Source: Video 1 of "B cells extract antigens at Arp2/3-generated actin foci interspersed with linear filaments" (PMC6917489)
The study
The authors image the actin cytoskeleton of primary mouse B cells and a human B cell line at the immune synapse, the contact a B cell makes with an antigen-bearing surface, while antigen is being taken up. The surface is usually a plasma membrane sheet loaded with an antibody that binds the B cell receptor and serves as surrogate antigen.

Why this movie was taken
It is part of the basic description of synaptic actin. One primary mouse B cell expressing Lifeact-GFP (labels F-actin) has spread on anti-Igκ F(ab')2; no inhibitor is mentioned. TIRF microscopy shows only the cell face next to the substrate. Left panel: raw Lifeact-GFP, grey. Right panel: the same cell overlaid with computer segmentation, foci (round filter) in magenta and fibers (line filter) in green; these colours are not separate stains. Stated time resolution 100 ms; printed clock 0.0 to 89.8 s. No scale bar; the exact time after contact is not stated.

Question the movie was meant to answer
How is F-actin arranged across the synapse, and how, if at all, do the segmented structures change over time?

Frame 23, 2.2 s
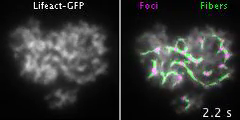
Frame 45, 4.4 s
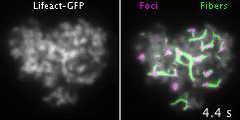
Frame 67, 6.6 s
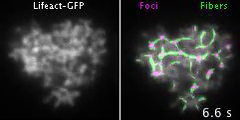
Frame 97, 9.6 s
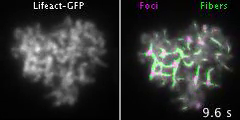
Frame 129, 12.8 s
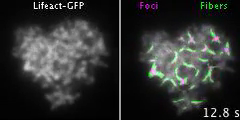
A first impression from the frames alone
The recurrent left corner focus may be one of several fixed actin sites around the contact. Seen: the notes follow one recurrent site, the left corner. By eye on the contact sheets, foci also return to nearly the same place at four other points. These are the left tip (about 4.4-5.2, 25.6-36.0, 51.2-54.6, 64.0-66.8 s), the upper left shoulder (15.2-16.8, 48.4-51.2, 66.8-69.2, 76.8-82.0, 89.8 s), the right outer edge (12.8-21.6, 29.8, 38.4, 48.8-51.2, 59.0, 69.2 s) and the lower inner right lobe (4.4-6.6, 16.8-23.0, 51.2-56.4, 71.8 s). The fibers between them are replaced within seconds. Inference: the network may turn over on a sparse, lasting scaffold of attachment points, such as receptor-antigen clusters, integrin contacts or trapped nucleators, that also holds the outline steady. Alternatives: the round filter may favour isolated signal at the edge, the substrate may have fixed bright spots, or many foci in a fixed outline may coincide by chance.

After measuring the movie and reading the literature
Actin spots favour some places for a minute
In a B cell gripping an antigen-bearing membrane, the actin pattern changes within seconds, yet bright actin returns to, or lingers at, some places more than chance for about a minute, both inside the contact and at its rim; why is not known.

The first reader proposed that actin foci keep returning to a few fixed points on the margin of this contact, perhaps attachment sites. Two tests that this needs come first. No antigen, integrin or height channel exists for this movie, so attachment cannot be tested. And when only brief foci are kept (merged tracks under 5 s), recurrence stays within chance; under 10 s it barely exceeds it. Repeated firing of short-lived foci is therefore suggested, not shown.

What is seen is a slow bias under a fast pattern. Focus maps from 0-40 s and 50-90 s correlate at 0.35; moving tracks to nearby places at the same edge distance gives at most 0.25. Masking the dominant left corner leaves 0.32 against 0.28. Raw Lifeact, without the round filter, agrees up to about 10 px inside the edge, though not in the deepest part. Along the moving rim the halves correlate at 0.64, maximum 0.41 for rotated controls, and memory is gone by 80 s.

Of five named places, three exceed the null, one is borderline and the left tip does not. Only the corner is strong alone, and it wanders after 45 s. Comparable sites lie inside the contact, so this is not a ring of anchors.

The raw pattern is common: 23 of 24 cells in Videos 4, 9 and 10 repeat better than any shifted copy, on anti-Igκ and anti-MHC and with four inhibitors; one SMIFH2 cell does not. Video 2 is weak. A shared camera pattern is unlikely.

The cause is open. In one Ramos cell, ARPC2 shares the memory, and both repeat where antigen is poor and uncorrelated with actin. The ARPC2/actin ratio has its own lasting pattern, which uneven closeness to the glass alone should not give; but ARPC2 scales almost one to one with actin, and the ratio hardly predicts later actin, which leaves that rival alive. CK666 cells keep a pattern too. I favour slow patterning of assembly at 45%, topography at 30% and slowly flickering foci at 15%. Any part in holding the outline steady is untested.

The paper calls foci stochastic and plots lifetimes, displacement and ARPC2 colocalisation, not recurrence. In T cells, printed ligand dots already predefine where foci form. What is left is a modest new case: a lasting bias in B cells without an imposed ligand pattern.

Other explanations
1. Contact topography in TIRF, 30%. Places closer to the glass look brighter whatever the actin does. For: pattern with every ligand and drug measured; symmetric actin-antigen coupling; ARPC2 and actin scale nearly one to one (slope 1.12). Against: the ARPC2/actin ratio has its own lasting pattern; a still DiD image shows some fibers without membrane signal (one cell, fibers only).

2. Slow turnover or flicker of a minority of long-lived foci, not re-formation, 15%. For: effect shrinks when merged tracks of 10 s or more are removed and is within the null for those under 5 s; corner occupied almost continuously. Against: the shoulder has five episodes separated by dark gaps of 5 s or more; tracks under 10 s still just exceed their null. Merging may also chain neighbouring foci or repeat firings, so removing long tracks can remove true recurrence.

3. Antigen-BCR clusters alone, 7%. For: colocalisation in Video 11 and in Video 2 from 8 min. Against: anti-MHC substrates, antigen-poor region.

4. Fixed optical, camera or compression pattern, 2%. Against: none of the cross-panel comparisons exceeds its shift maximum (assuming comparable crops); rim memory reaches zero at 80 s; Video 2 falls to about 0.1 by 21 s.

5. Edge bias of the round filter or chance, 1% for the whole effect. It does account for the left tip; not for the raw interior signal.

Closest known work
Nearest: PMC4355629 (opened, passages). T cells: WASP/Arp2/3 foci form de novo at TCR microclusters, and printed ligand dots predefine where they form. Same: a slower pattern sets where fast actin assembles. Left as new: in B cells on membrane sheets, with no imposed ligand pattern, a lasting actin pattern is present in 23 of 24 measured cells, including anti-MHC cells, and in antigen-poor parts of one Ramos cell.

PMC8236648 (opened, passages): germinal-centre B cells keep WASp-dependent central actin foci up to 20 min, with kymographs of peripheral actin lifetimes. Same: long-lasting actin sites in a B cell contact. Differs: stable central foci on bilayers, no recurrence test.

PMC6917489 (opened, source): lifetimes and displacements, no recurrence.

PMC10715734 (search opening only): centripetally moving foci in contracting B cells. PMC5316839 (search opening only): self-organised Arp2/3 patterns in HeLa cortex.

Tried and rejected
- Five special marginal points: 3 of 5 above chance, 1 borderline, 1 not; strong sites also inside.
- Permanent sites: rim correlation reaches zero at 80 s; corner wanders.
- Recurrence of strictly brief foci: tracks under 5 s within the null. Larger randomisation gave no output.
- The corner as sole source: masked, r stays 0.32, null max 0.28.
- BCR antigen as sole cause.
- Shared camera pattern, block artefact.
- Bleedthrough as main source of Video 2 coupling: correlation decays slowly with lag both ways.
- Topography: ratio test inconclusive.
- Positive control: the PP2 cell with visibly static foci scores 0.69 at 30 s and split r 0.85. Treatments not ranked: few cells, differing contrast.
- Cannot be run: bare-substrate, antigen, integrin or height tests in Video 1.

